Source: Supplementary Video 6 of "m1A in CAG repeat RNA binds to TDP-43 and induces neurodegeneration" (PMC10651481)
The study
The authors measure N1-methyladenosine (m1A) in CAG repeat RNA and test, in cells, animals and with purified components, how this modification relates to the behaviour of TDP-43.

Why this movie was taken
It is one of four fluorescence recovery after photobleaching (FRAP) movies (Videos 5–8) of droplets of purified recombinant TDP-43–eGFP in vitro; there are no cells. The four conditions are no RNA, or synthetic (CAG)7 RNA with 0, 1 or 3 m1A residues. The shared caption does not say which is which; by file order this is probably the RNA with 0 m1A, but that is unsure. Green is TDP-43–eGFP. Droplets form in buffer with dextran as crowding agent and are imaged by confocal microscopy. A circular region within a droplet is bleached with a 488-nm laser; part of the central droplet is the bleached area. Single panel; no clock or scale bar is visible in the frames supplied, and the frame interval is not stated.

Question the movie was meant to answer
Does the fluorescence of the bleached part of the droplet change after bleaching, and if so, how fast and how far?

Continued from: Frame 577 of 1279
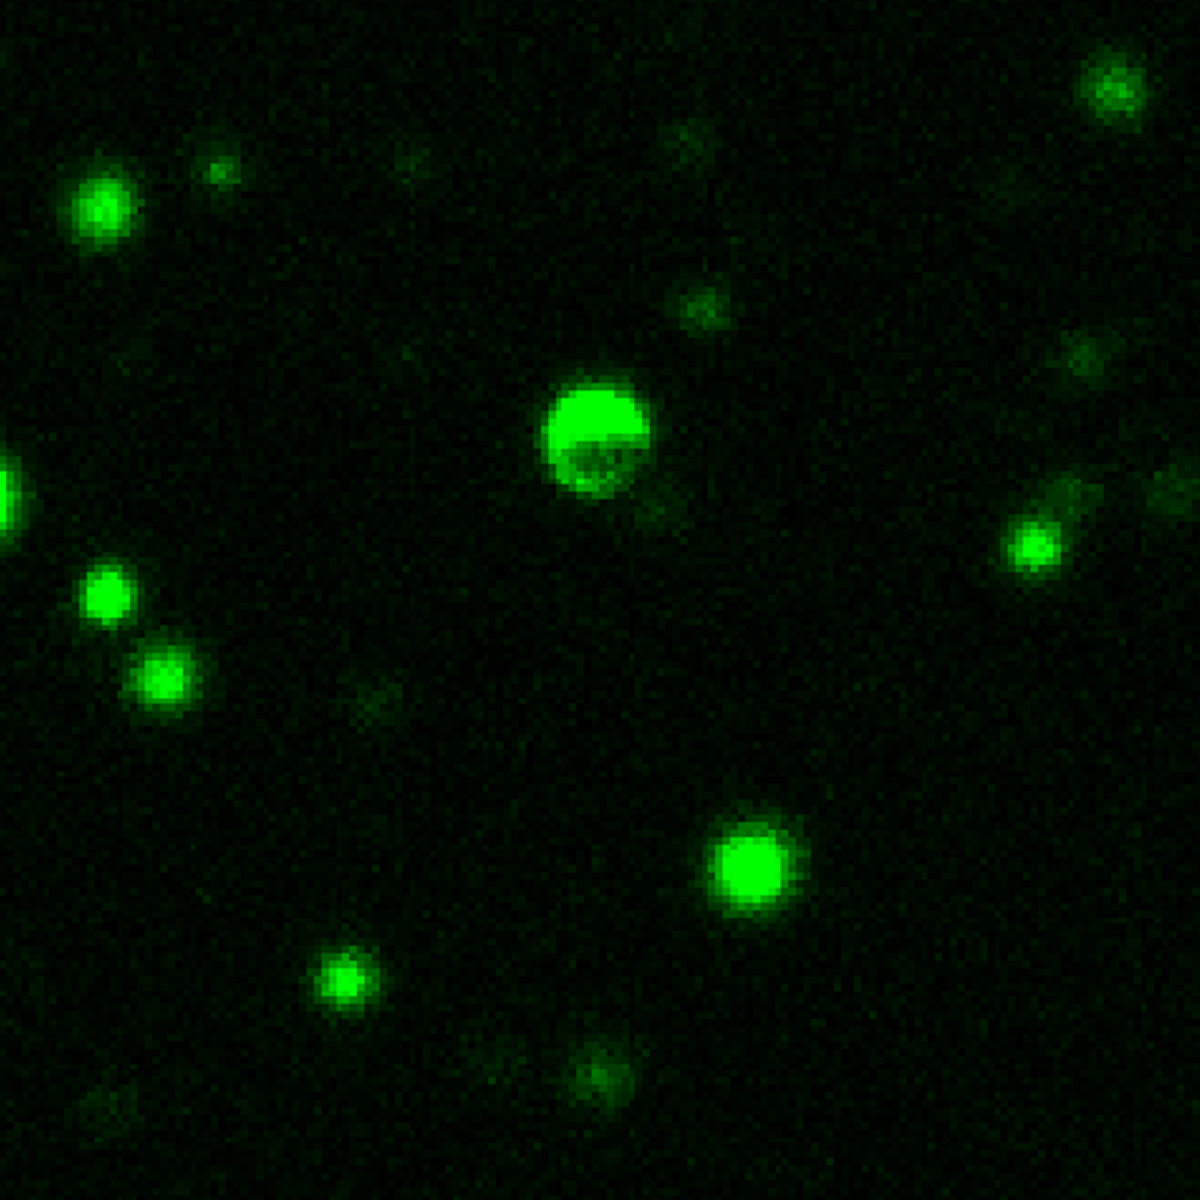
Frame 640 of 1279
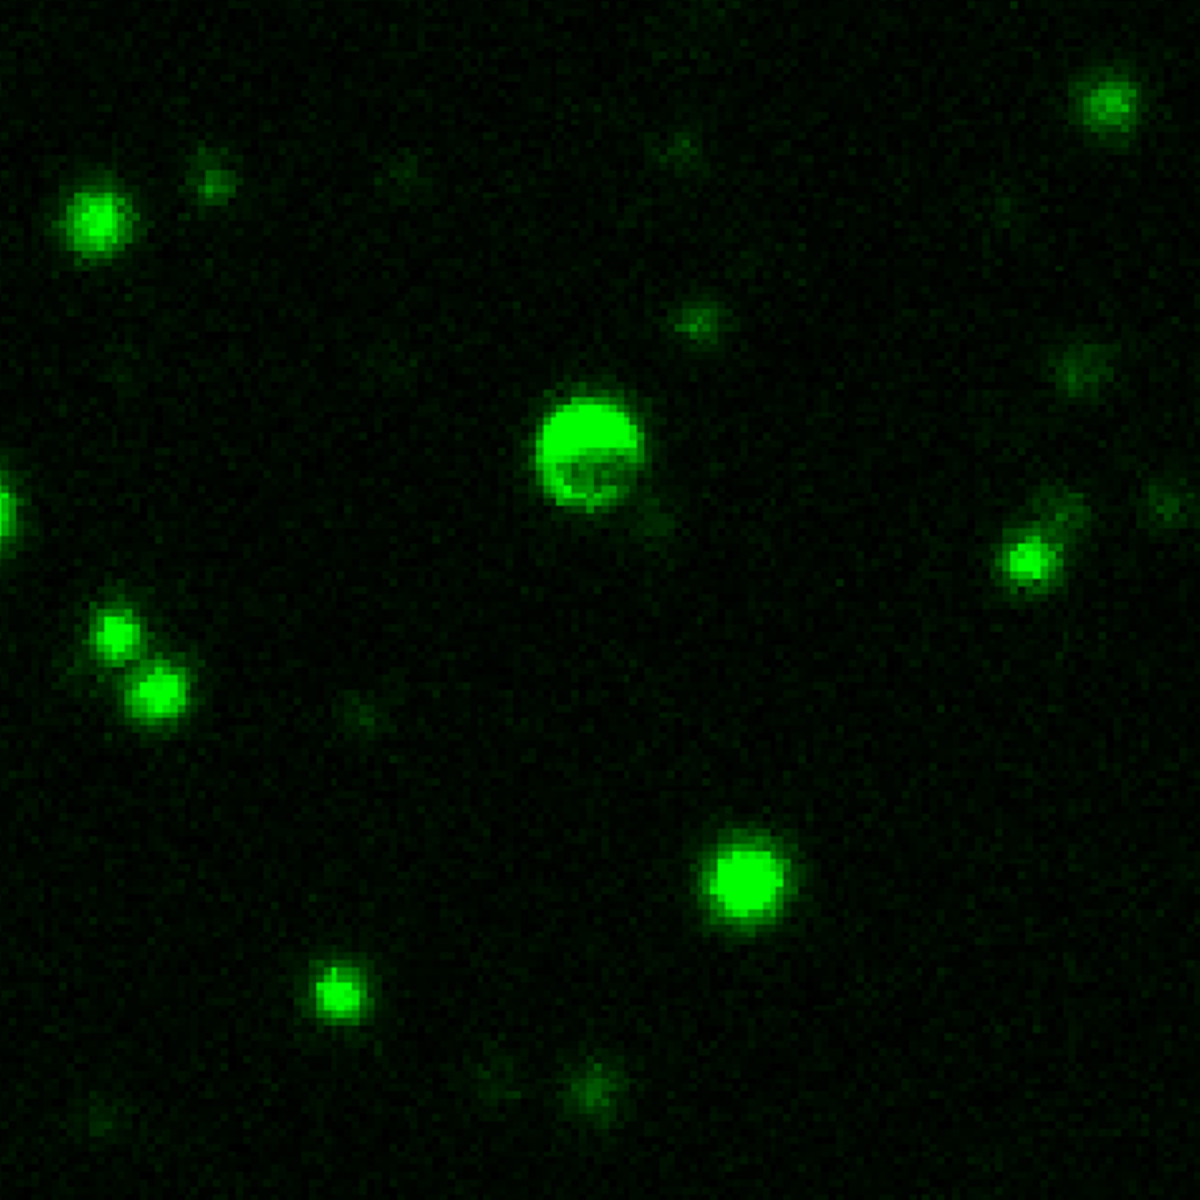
TDP-43 exchange in the central droplet remains slow and incomplete. The bleached part is about a tenth brighter than before, in the core as well as the rim, which continues the earlier trend. The step is small, close to pixel noise, and other droplets vary in both directions with focus. The border with the bright half is still fairly abrupt, although its steepest part now sits a little further into the bleached side than at the start, so some protein may have crept across. Most of the interior has not remixed about halfway through the movie. The droplet's contents have also not rotated noticeably, since the dark part keeps its position.

The wandering droplet has moved well beyond the shared drift and now lies almost against its neighbour, their blurred edges meeting. Each keeps its own round outline and a dimmer gap separates them, so no fusion is visible. They may be just touching or lie at different heights. If they are in contact, how quickly they merge and round up would give a second test of fluidity, independent of bleaching.

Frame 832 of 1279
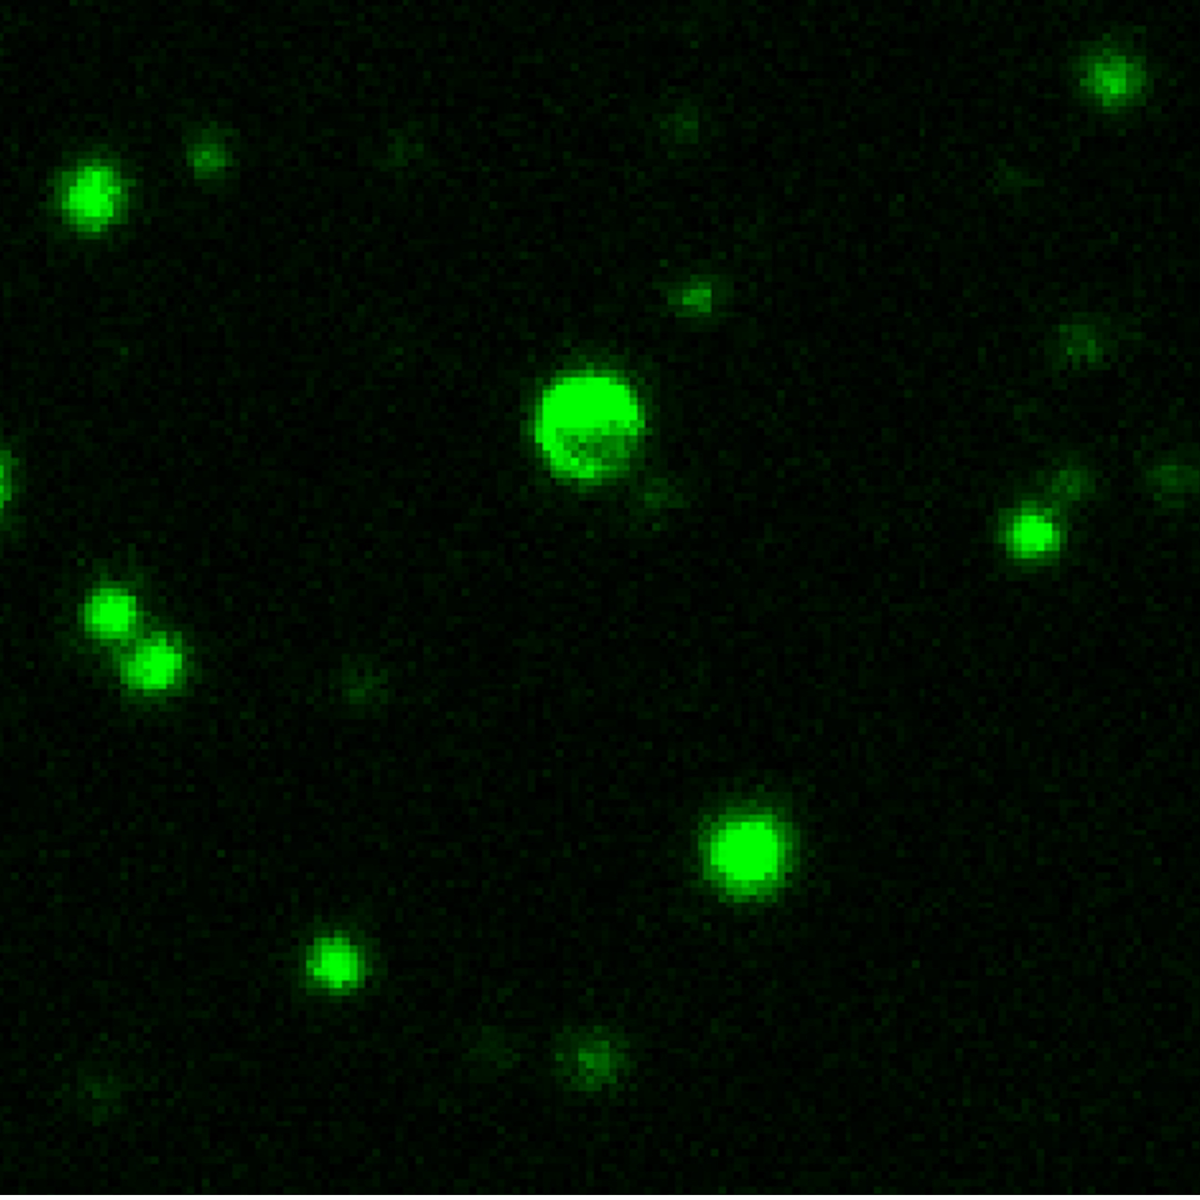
TDP-43 keeps slowly replacing bleached protein in the central droplet. The dark core has shrunk and become less dark, and the lower rim and the flank beside it now form a thicker band joined to the unbleached half. The largest reference droplet is about as bright and as wide as before, so neither a general signal rise nor a large focus shift explains this well. The gain therefore supports a slowly mobile fraction. Protein creeping round from the bright half would fit the thickened flank, but entry from solution remains possible. A dim patch persists just below the still fairly sharp border, so remixing is incomplete and many molecules are probably still held by long-lived contacts.

The two close droplets approach, separate slightly and approach again, changing their relative angle. Both stay round with a dimmer gap between them. They are probably jostling, perhaps at different heights, rather than firmly joined, so their failure to fuse does not show that they are solid.

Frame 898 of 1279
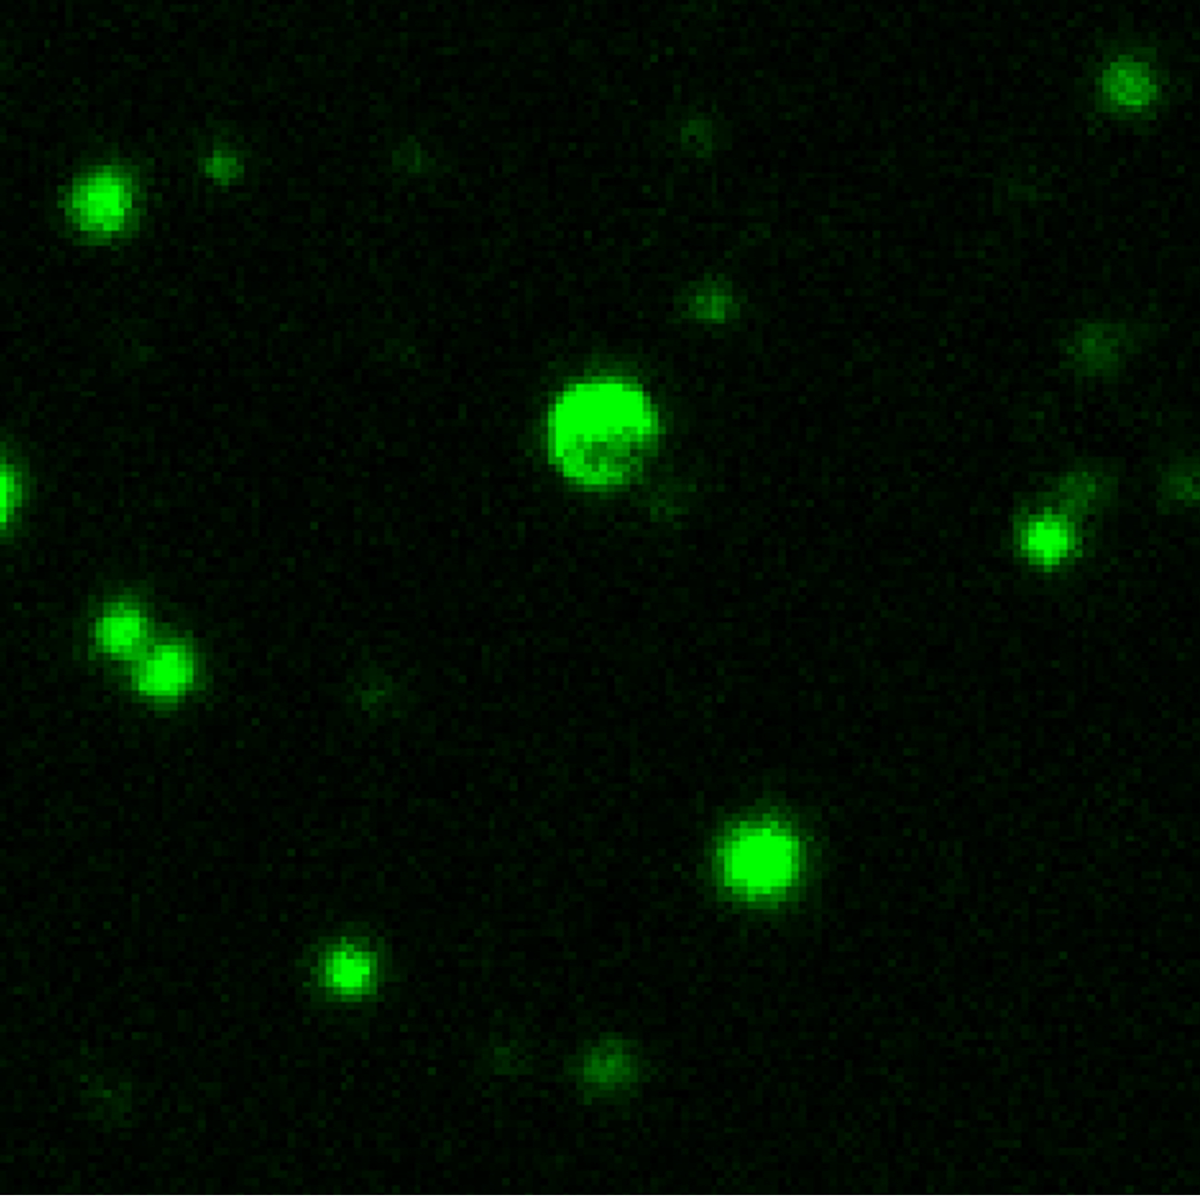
TDP-43 shows no measurable net replacement in the central droplet over this interval. The bleached part keeps the same average brightness, the lower rim does not gain, and the dark patch is only redrawn within pixel flicker, slightly deeper on the flank away from the wandering droplet. The largest reference droplet holds steady, so neither fading nor focus is obviously hiding a gain. The upper border looks more ragged and reaches slightly further into the bleached side, possibly because some protein is crossing it directly, but no broad gradient has formed. A slowly mobile fraction within a largely long-lived network, or a uniformly very viscous liquid that is still recovering, would both fit. One flat step cannot separate a pause from a plateau; a lasting plateau in the remaining frames would favour the first.

The two close droplets have moved nearer still, beyond the shared drift, and their edges now overlap in the image, their centres about one droplet width apart. Each still has its own rounded outline with a notch between them, so no merging is visible. They may be in contact or partly overlapping at different heights.

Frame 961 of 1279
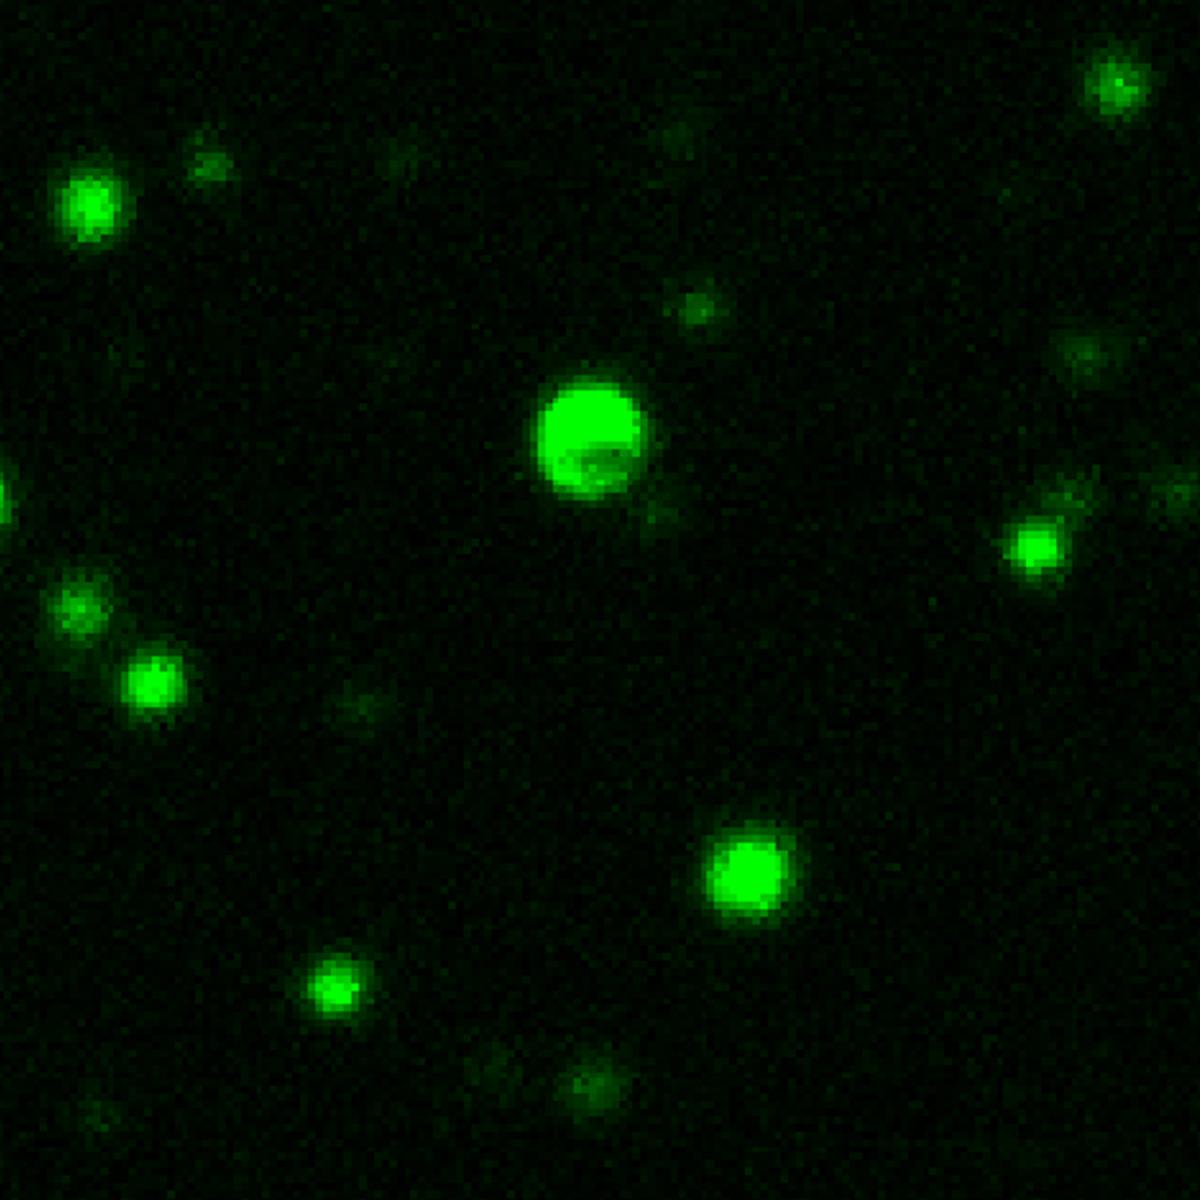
TDP-43 is again entering the bleached part of the central droplet, so the flat previous step was a pause or noise rather than a lasting plateau. The dark patch has shrunk to a dim wedge, and the flank facing the wandering droplet and the lower band beside it now merge with the unbleached half. All the main reference droplets look a few per cent brighter, the largest also slightly broader, so a focus change exaggerates this step; the bleached part gains more than they do, and it continues the longer trend.

The remaining wedge lies toward the flank that has been dimmer since bleaching. Its lopsidedness therefore partly reflects an uneven bleach, with the brighter flank reaching the display ceiling first, as well as a somewhat larger gain on that side. It is weak evidence for any one route of entry. A very viscous liquid that is still remixing now looks more plausible than it did earlier.

The two close droplets have separated, with a clear dark gap, and the wanderer has dimmed, probably by leaving focus. They had therefore not fused or firmly stuck; their overlap was a brief touch or a difference in height, and says little about fluidity.

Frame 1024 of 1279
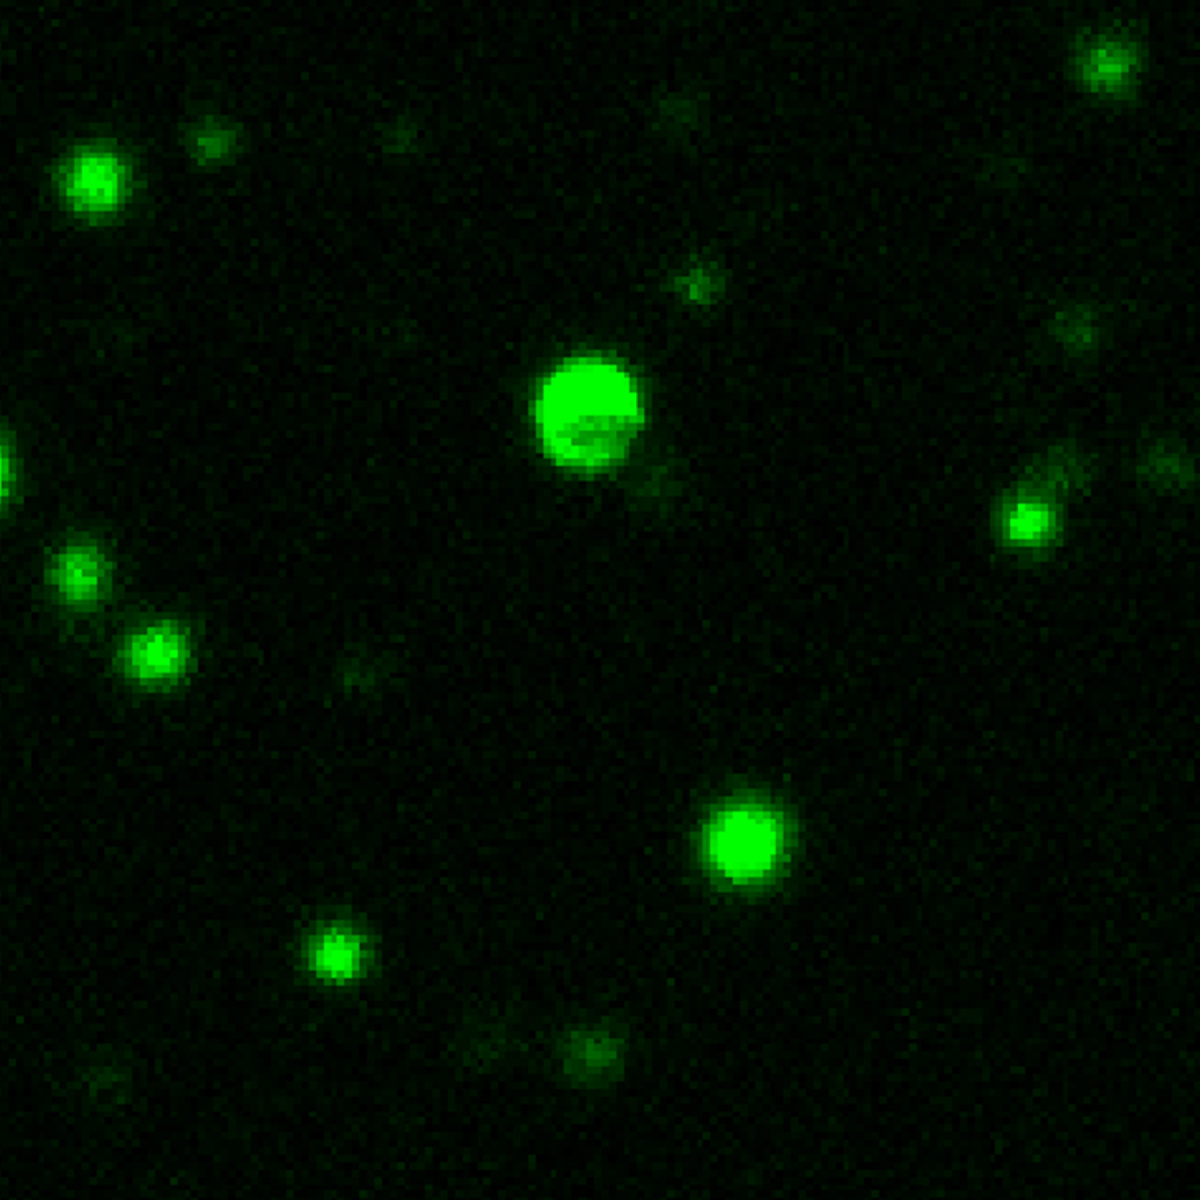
TDP-43 makes a modest further gain in the bleached part of the central droplet. The dim patch is less dark at its deepest point and its darker area is less than half as large, although a dim band still stretches beneath much of the unbleached half. The reference droplets are about as bright as before or slightly dimmer, so a general signal rise does not explain the gain.

The filling remains lopsided: the flank facing the wandering droplet is close to the display ceiling, while the opposite flank, dimmer since bleaching, is still the deepest part. The border with the bright half remains visible, so some bleached molecules have still not been replaced, probably because contacts release slowly or the interior is very viscous. One small step cannot tell continuing slow recovery from the start of a plateau.

The wandering droplet brightens slightly and moves a little further from its neighbour, as expected if it floats freely through focus; fusion remains untested.

